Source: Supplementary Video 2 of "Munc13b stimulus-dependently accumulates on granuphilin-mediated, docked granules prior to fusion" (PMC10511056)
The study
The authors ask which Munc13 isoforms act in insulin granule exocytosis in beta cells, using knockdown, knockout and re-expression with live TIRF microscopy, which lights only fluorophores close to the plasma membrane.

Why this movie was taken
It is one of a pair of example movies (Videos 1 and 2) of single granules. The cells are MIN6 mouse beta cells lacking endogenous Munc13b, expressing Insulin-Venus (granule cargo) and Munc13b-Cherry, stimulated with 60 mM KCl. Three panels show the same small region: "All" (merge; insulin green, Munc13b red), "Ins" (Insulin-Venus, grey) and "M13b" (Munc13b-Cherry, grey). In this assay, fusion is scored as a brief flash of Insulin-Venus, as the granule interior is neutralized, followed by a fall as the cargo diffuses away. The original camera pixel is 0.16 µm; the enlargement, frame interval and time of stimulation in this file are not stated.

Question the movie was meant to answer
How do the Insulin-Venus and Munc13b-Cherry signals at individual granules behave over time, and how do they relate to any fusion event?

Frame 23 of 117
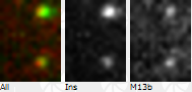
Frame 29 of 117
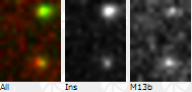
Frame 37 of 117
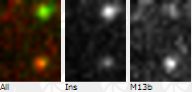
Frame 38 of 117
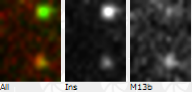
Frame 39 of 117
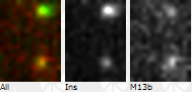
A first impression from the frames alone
Munc13b builds up on an already docked granule long before fusion, then partly declines before the flash. In the frames, Munc13b-Cherry at this granule goes from a loose patch (frames 1-16) to the strongest Munc13b signal in the region (strong at 29, 34, 37, 40, 47). It is clearly weaker by frames 52-57 and still enriched at the flash (60). Insulin-Venus changes little during the rise, so the granule moving closer to the membrane or channel leakage does not explain it. Munc13 proteins are known to open syntaxin for SNARE assembly. Inference: Munc13b is recruited to a pre-docked granule as a priming step, and some leaves once the SNAREs are assembled. The order (arrive, peak, decline, fuse) is more informative than simple co-localization, because it suggests a completed step rather than a trigger. It is one event with strong noise.

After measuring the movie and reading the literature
Munc13b gathers on an insulin granule before fusion
The priming protein Munc13b builds up on a docked insulin granule, peaks about two to three seconds before fusion and partly falls away before release, which is very probably the example event the source paper already plots.

What was claimed. The dimmer docked insulin granule gathers Munc13b long before it fuses, then loses part of it before the flash. The first reader took this as a completed priming step.

What could not be tested. SNARE state, time of stimulation, mutants and a many-event average are not in these files, so mechanism is inference throughout.

What the pixels show. The observation holds, for one event. Munc13b-Cherry starts at about 42 units, climbs from around frame 17, peaks at frame 36 (33-41), stays near 92 until frame 51, and drops to about 52 by frames 52-57, before the insulin flash at frame 60. Allowing for correlated frames, the rise is +59 [52, 69] and the fall -44 [-55, -35]. Background apertures average no more than 3.4 over the plateau window, and the one non-fusing neighbour shows no detectable rise over the same frames. Insulin is not quite constant: it rises 1.27-fold alongside, but Munc13b still rises 2.15-fold relative to it, and falls while insulin stays. Bleed-through and bleaching fail against the neighbour.

Other movies. The rise repeats in one of two: Video 3, 1.7-fold. Video 1, the authors' contrast case, has none. The fall is weaker evidence. In Video 3 Munc13b dips before fusion, but granuphilin dips with it at a constant ratio, so Munc13b leaving on its own repeats in none of two.

What the paper says. This is its headline result: 23 of 58 resident events, 1.9-fold, 2.84±0.35 s before fusion, citing this video against Video 1. The lower trace of Fig. 3C is very probably this event, down to a small late insulin bump. If its 12 s axis applies, my lag is 2.5 s. Munc13a shows no rise in the example trace, and Munc13b knockdown nearly removes fusion of granuphilin-positive residents. Priming by syntaxin opening, the lag, and CAPS as a possible later factor are in the Discussion.

What is left. I found no discussion of the fall before the flash. Release after SNARE assembly is one reading; ordinary unbinding or a changing lipid or calcium signal would look the same. Accumulation is not needed for every fusion (35 of 58 had none detected), and the neighbour's Munc13b later drifts up without fusing. A flash-aligned average of the 23 events, divided by a granule-site marker, would test it.

Verdict. Observation confirmed, priming plausible, completed step unproven, and already in the source paper's text and figure.

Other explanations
1. Granule moving axially in the evanescent field. As full cause of the rise: 0.05. For: insulin rises 1.27-fold and correlates with Munc13b at 0.50. Against: 2.15-fold rise remains after division by insulin; insulin stays at 74 while Munc13b halves. For Video 3's late fall this rival is live, because granuphilin and Munc13b fall together.
2. Venus bleed-through or display scaling (0.02). Against: the brighter upper granule has a flat red/green ratio of 0.37-0.42 until frame 57, and the insulin flash gives no red peak.
3. Noise or chance wandering (0.03). Against: largest background window mean 3.4 against a plateau near 100; block-bootstrap intervals exclude zero; repeats in 1 of 2 movies. For: the neighbour's red signal wanders up by 16 [8, 26] later, about a quarter of the fuser's rise, without fusion.
4. The fall is photobleaching (0.02). Against: the neighbour does not fall over the same frames beyond noise (67 to 63).
5. The fall is reversible unbinding, or a changing lipid or calcium signal, unrelated to finished SNARE assembly (about 0.6). Nothing available separates this from the first reader's inference.

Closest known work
PMC10511056 (source; opened): very probably the same event, quantified, with the same priming interpretation; what is left is only the meaning of the fall before the flash. PMC13452794 (passages opened): Munc18 and syntaxin cluster at insulin granule docking sites and are lost at fusion; a different protein, tied to docking. PMC5451232 (passages opened): L-type channels slowly associate with docked insulin granules through Munc13; no flash-aligned Munc13b rise in what I read. PMC4798968 (abstract only): Munc13-2 is needed for chromaffin granule priming; no granule-level Munc13b trace in the abstract.

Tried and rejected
Checked: noise (28 background apertures), frame correlation (block bootstrap), aperture choice (4 sizes), bleed-through and axial movement (red/green ratio, neighbour), bleaching, drift, repeated frames, saturation. Came out against the reading: insulin is not constant (1.27-fold, r=0.50); the neighbour wanders upward later without fusing; in Video 3 the fall is shared with granuphilin and its rank test gives p=0.07. Five literature searches found no other flash-aligned Munc13b trace at insulin granules. Not testable: time of KCl addition, population average, C1/C2B/MUN mutants, SNARE state.

